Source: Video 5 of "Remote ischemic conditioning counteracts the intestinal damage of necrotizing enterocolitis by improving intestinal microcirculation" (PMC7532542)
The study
The authors induce necrotizing enterocolitis (NEC) in newborn mouse pups from postnatal day 5 to 9 with hyperosmolar formula, hypoxia and lipopolysaccharide. They test whether remote ischemic conditioning, brief cycles of blocking and releasing blood flow to a hind limb, affects the intestine and its blood supply.

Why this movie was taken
It is the breastfed control in a set of four recordings; the others are NEC pups without conditioning or with one of two conditioning schedules. This pup had neither NEC induction nor conditioning. It is a RosaGFP pup at postnatal day 9, anaesthetised and immobilised, with the intestinal submucosa imaged live by two-photon microscopy (20x water objective, 910 nm excitation). The single green channel is GFP fluorescence; the text does not state which cells carry it in RosaGFP pups. The authors say the recording depicts submucosal arterioles. One panel, 20 frames; frame interval not given. Scale bar 50 µm.

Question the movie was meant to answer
What do the submucosal vessels and the blood flow in them look like in a control pup?

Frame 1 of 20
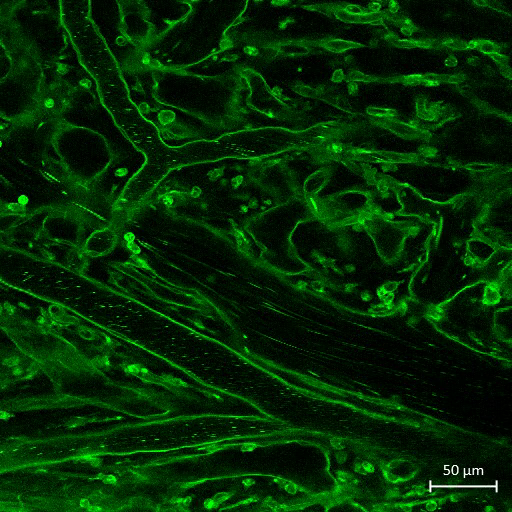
The submucosa is the intestine's distribution layer: its arterioles carry blood toward the mucosal capillary networks, and its venules collect the return. Smooth muscle around the arterioles sets their calibre and hence perfusion, which matters because NEC is associated with impaired intestinal blood supply. This breastfed pup supplies the reference for open vessels and flow that the NEC and conditioned pups will be compared against.

At this moment the bed looks patent and perfused. GFP outlines vessel walls and many stromal cells, suggesting widespread, membrane-enriched expression, although the labelled cell types are not specified. Continuous walls enclose a forked vessel, about 20 µm wide in its main limb and 15 µm in its side branch, and a trunk about 28 µm wide joined by a side branch of roughly 22 µm, with no obvious focal constriction. Their dark lumens carry many short dashes, most likely blood cells or platelets crossing the scanning beam in motion; any unlabelled red cells would be invisible. A broader channel alongside the trunk contains longer streaks along its axis; it may be a paired vein, with flow direction or speed relative to the scan changing how its cells are drawn out. Rounded cells between vessels, probably partly resident immune cells, remain sharply outlined, so the streaking belongs to the blood rather than to tissue movement. A few brighter spheres instead lie along the edge of the broad channel and could be inside it. One frame cannot establish flow direction, speed or vasomotion.

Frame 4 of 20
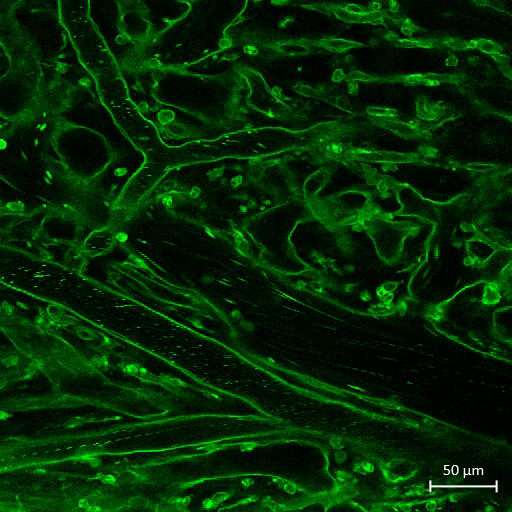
White blood cells are probably rolling along the wall of the broad channel while smaller blood elements stream past, which strengthens its reading as a vein. At the channel's near end, a small cluster of bright round cells appears to advance roughly 25–30 µm along the wall, then only 7–8 µm. By this frame its place is empty, but two dimmer round cells lie nearly 70 µm farther along the same wall; they are probably the same pair, released from the wall and now partly out of focus. Another cell has appeared behind and moves only about 3 µm. In other tissues, such stop-and-go travel comes from brief selectin bonds forming and breaking on venular endothelium. It needs no disease: in exteriorised mouse muscle, surgical handling alone brings P-selectin to the venular surface and starts rolling [PMC4396399], so exposing this gut may promote it. If these are the same cells, venous blood runs toward the wide end of the channel.

A similar bright cell beside the rounded profile next to the forked arteriole moves about 17 µm and then 5–6 µm toward the vein before it is lost, so that dark space is probably also a vessel lumen.

The arterioles keep their calibre, with a fresh pattern of dashes in each frame and no matching wall-bound cells. Flow thus persists without visible vasomotion, though the unknown frame interval prevents a speed estimate.

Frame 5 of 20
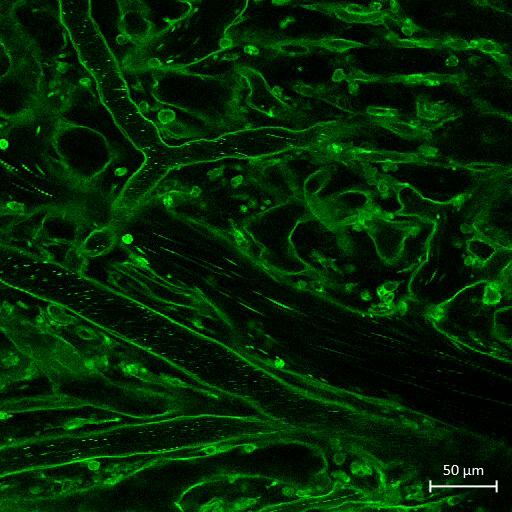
White blood cells probably continue their slow travel along the vein wall while the central blood moves far faster. The bright round cell at the upstream end shifts only about 4–5 µm toward the wide end, roughly half its own diameter. This slow creep supports wall contact through brief, repeatedly broken bonds rather than free flow. A second bright cell now sits at the wall beside the trunk. A smaller bright spot lay about 7 µm upstream of it in the previous frame, so it may have crept forward or simply come into focus. The two dimmer round cells have faded further; faint round shapes roughly 13–16 µm farther along may be the same cells leaving the focal plane.

In the vein's core, more long streaks follow the axis, while the arterioles again carry a new pattern of short dashes, so both sides remain perfused. The signal does not identify the streaming elements; platelets are possible.

The trunk's walls hold their calibre. Around the lower side branch, walls sharpen and neighbouring structures appear together, suggesting a slight gut movement through focus rather than dilation.

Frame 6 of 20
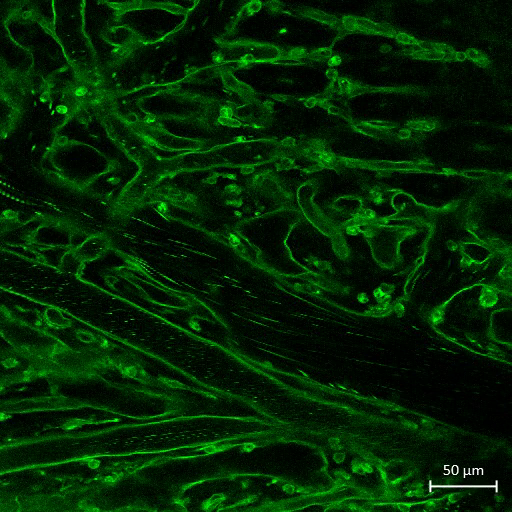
The gut wall has moved, probably from a passing muscle contraction or a breath, and this tissue shift explains most of the change. Around the branching arteriole, its fork and a neighbouring rounded profile move together by roughly 7–11 µm, and new cells and vessel segments come into the plane. The trunk and its lower side branch shift by only about 3 µm or less. Part of the branching arteriole now seems pinched off with few dashes inside, but its wall is being sectioned as the lumen leaves focus, so this is not evidence of constriction or stopped flow.

The tilt also helps with the anatomy: streaks now run beneath the arteriole's lower end from a vessel on the far side into the broad channel, suggesting an upstream continuation or tributary of the vein. The trunk keeps its calibre and fresh dashes, so perfusion continues. Both bright wall-associated cells have disappeared, but with the tissue moving I cannot tell whether they rolled on, detached or left focus.

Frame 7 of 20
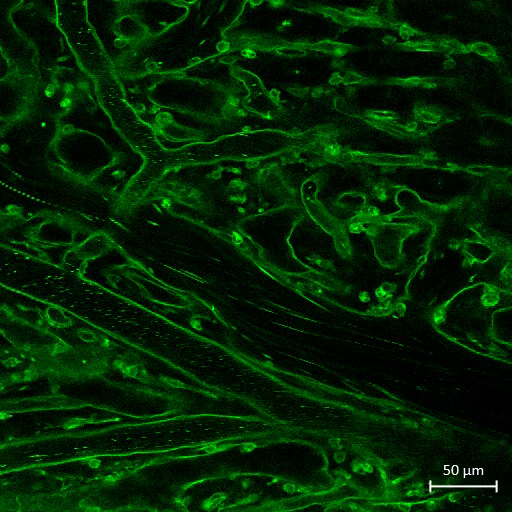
The gut wall has settled back, and the branching arteriole proves open: its upper limb, fork and side branch again form one continuous lumen about 15–20 µm wide, carrying fresh dashes. The fork and neighbouring rounded profile shift together by roughly 7–8 µm, so the apparent pinch came from tissue leaving the focal plane, not smooth muscle constriction. A relaxing gut muscle layer or a breath could explain the rebound.

Two narrower vessels, one on each side of the arteriole's side branch, now open in section with small bright specks inside. Blood elements therefore reach these finer branches, though one frame cannot show whether they are moving.

In the upstream vein, a row of evenly spaced dots probably marks one cell caught on successive scan lines. If scanning runs downward, that cell travels toward the wide end, matching the earlier flow direction. Two bright cells along the vein's wall barely move, so they are probably adherent or perivascular, not rolling. The trunk keeps its calibre and flow.

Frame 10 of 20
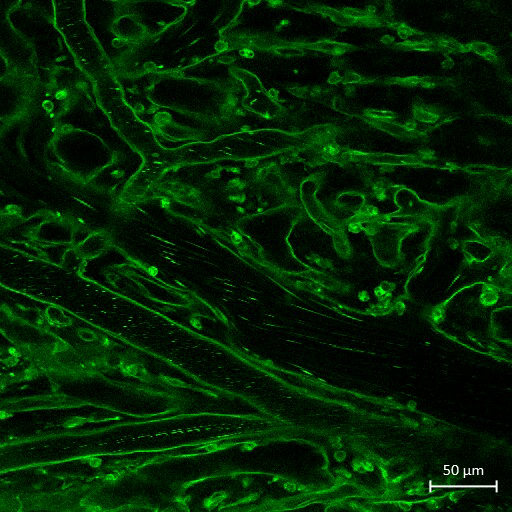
A white blood cell probably rolls along the vein wall facing the trunk. The bright round cell enters the plane at the previously empty wall, then moves about 18 µm downstream within one frame, roughly two of its diameters, while the wall beneath stays put. Core streaks, replaced every frame, outpace it. By contrast, the two cells on the opposite wall still hold their places, supporting adhesion or a perivascular site.

Beside the rounded profile next to the branching arteriole, bright cells creep a few micrometres per frame toward the vein. Faint curved streaks pass nearby, so they may be rolling in a tributary.

The rolling cell agrees with the direction I inferred from the vein's dotted row, supporting a downward scan. A similar row in the trunk's lower side branch would then mean blood runs outward from the trunk, as expected for an arteriole distributing blood beside a vein draining the opposite way. Arteriolar calibre is steady.

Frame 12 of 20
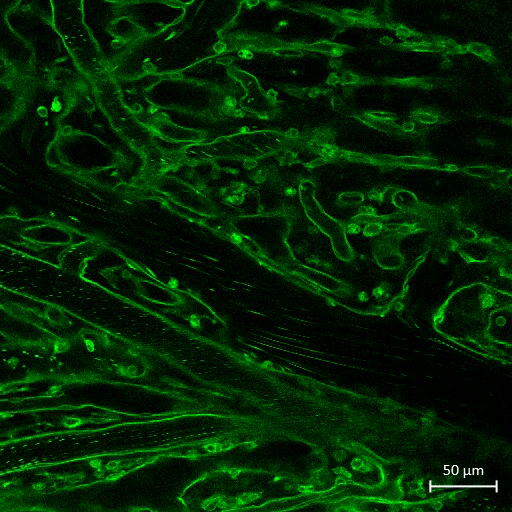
The white blood cell on the trunk-side vein wall is probably still rolling but slowing. Its steps shrink from about 18 µm to roughly 11 and then 6 µm, while the wall beside it hardly moves and the core streaks keep changing. More selectin bonds holding at once could brake it, but stop-and-go rolling varies anyway and firm arrest is not shown. The two bright cells beside the rounded profile also move toward the vein by about 4 µm per frame, leaving that profile behind, which favours slow rolling in a tributary.

By the second frame the gut wall has shifted focus again, blurring the arteriole's fork and the trunk's far end, so neither shows constriction. The new plane reveals streaks running unbroken under the arteriole, confirming the vein's upstream continuation. A short branch opens from the trunk, with dashes inside, facing the arteriole's lower end; the trunk probably feeds that arteriole across the vein. Dashes in a newly exposed small vessel below the trunk suggest flow there too.

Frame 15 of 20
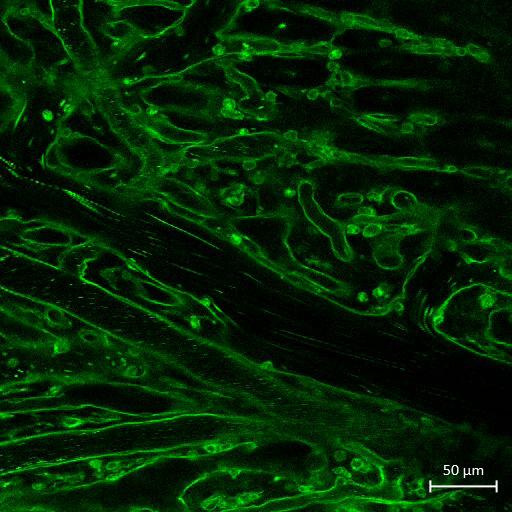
A white blood cell on the vein's trunk-side wall probably lets go and catches again, so its earlier slowing was not progress toward arrest. If I am following the same cell, it jumps about 17 µm, then advances only about 7 and 4 µm. A second bright cell sits farther along the wall for one frame, so the identity is not certain. Uneven steps fit rolling on selectin bonds that form and fail at random.

Blood is also joining the vein from the side. Beside the rounded profile, one bright cell creeps toward the vein at 1–6 µm per frame while elongated streaks appear around it, strengthening the case for a tributary with slow wall-bound cells. Near the wide end, nested curved streaks now bend around a tissue island into the channel, probably marking another venule draining in.

The trunk keeps its calibre and fresh dashes. The branching arteriole's blurred fork still reflects focus, so no vasomotion is shown.

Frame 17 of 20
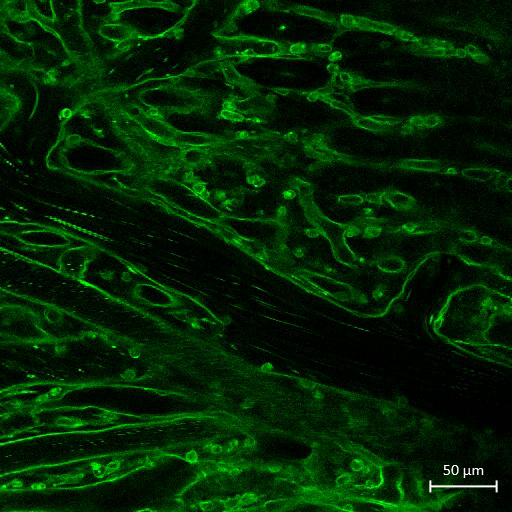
Blood from at least two tributaries is converging on the vein, and the junctions can now be seen. As the gut wall shifts focus again in the second step, a continuous wall appears from beneath the branching arteriole, around the rounded profile and into the main vein wall. Dashes and curved streaks follow this path, so a venule probably crosses under the arteriole to drain here. Near the wide end, another wall turns smoothly into the vein, strengthening the case for a second venule.

In the first tributary, one bright cell advances about 14 µm toward the vein, if it is the same cell, then disappears. Another stays on the wall and moves with it as the tissue shifts, consistent with at least brief adhesion. The rolling cell on the vein's trunk-side wall probably jumps about 14 µm too, then is lost as focus changes; detachment is not shown.

Fresh dashes keep crossing the trunk and its lower side branch. Their blurred segments are no evidence of constriction.

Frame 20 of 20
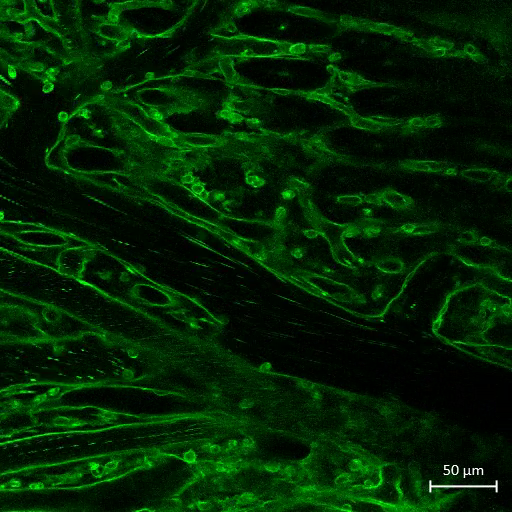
White blood cells are probably collecting on the first tributary's endothelium while blood keeps flowing past them. The round cell already on its wall moves only about 3 µm over three frames, although the wall is now nearly still. This strengthens the case for firm or almost firm adhesion, which in other venules depends on integrins rather than selectins alone. A second cell flattens against the wall just downstream for one frame and is then gone from that spot. By the end, two more sit along the wall upstream, and another stays within a few micrometres of its place on the opposite side. Some may have come into focus rather than arrived by flow.

Long streaks and dotted tracks still fill the vein's core, and fresh dashes cross the trunk and its lower side branch, so these cells are not visibly blocking flow. Where the trunk's two walls are still in focus, its lumen holds steady across these frames at about 26–27 µm; the forked arteriole has left focus, so its calibre cannot be judged here. The control vessels that remain visible stay open and perfused, but white-cell contact with venules is not absent; imaging the exposed gut may contribute.

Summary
Submucosal arterioles distribute blood toward the mucosa, and venules gather its return into larger veins. In frame 1, a trunk arteriole about 28 µm wide with a side branch of about 22 µm, and a forked arteriole 15–20 µm wide, lie beside a broader vessel, probably the paired vein. Moving blood elements appear as dashes or streaks, and their pattern changes throughout. The apparent pinch in the forked arteriole at frame 6 reversed by frame 7 and came from gut-wall movement, not demonstrated muscle constriction.

From frames 1–5, and again from 9–16, bright round cells, probably leukocytes, advanced unevenly along the vein wall while core blood outpaced them; similar cells crept down a tributary in frames 1–3 and 7–16. The vein's upstream continuation was suggested at frame 6 and clear from frame 12, and its junctions with tributaries by frame 17. From frames 17–20, one cell on a tributary wall moved only about 3 µm, consistent with adhesion. By frame 20 the forked arteriole had largely left focus, but streaks still filled the vein. The frame interval is unknown, so durations and speeds cannot be given.

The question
Partly. In this control pup, the submucosal arterioles are smooth-walled, branched, open and perfused, without visible focal constriction or stopped flow. The trunk stays close to 28 µm and its side branch close to 22 µm through frame 16. Frames 1, 5 and 10 show this best; frame 7 confirms that the forked arteriole stayed open. Persistent venous streaks and converging tributaries in frames 15–20 support continued drainage.

Arterial and venous identities rest on branching, apparent flow direction and wall-bound cells, not specific markers. Late focus drift prevents following the forked arteriole's calibre to the end, so slow vasomotion cannot be excluded. Without frame timing or scan rate, flow is qualitative. One pup cannot establish the normal range or any effect of NEC or conditioning.

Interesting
1. Leukocytes probably roll and adhere even without NEC (frames 1–5, 7–20). Handling the exposed gut is a leading explanation, since surgical preparation alone triggers P-selectin-dependent rolling in mouse muscle venules [PMC4396399]; neonatal surveillance is another, although selectins are reported to be reduced in newborns [PMC5078115]. The authors' NEC recording also shows bright round cells inside vessels, so their presence alone does not mark health or disease. I am fairly confident of wall contact, less so of identity. Ly6G labelling, P-selectin or integrin blockade, and varied exposure times would test this.

2. Arterial and venous blood probably run in opposite directions side by side. Rolling cells give the venous direction, and venous dotted tracks match it only if the scan runs downward; the dotted tracks in the trunk's side branch (frame 10) then mean flow away from the junction. The angle of that junction suggests, but does not prove, that the trunk also runs against the vein. This could permit countercurrent exchange. Confidence is moderate. Repeated line scans along each vessel would settle it, and oxygen imaging would test exchange.

3. Labelled blood elements seem too sparse to represent all red cells, so the dark lumen probably contains many unlabelled ones and the dashes may be mostly platelets. In mT/mG reporter mice, red cells show almost no fluorescence while platelets and most leukocytes are bright [PMC8037568]; whether this pup's GFP line behaves the same is unknown. Confidence is moderate. Flow cytometry of this line, with CD41 and Ter119 labelling, would identify them and show what the dashes measure.

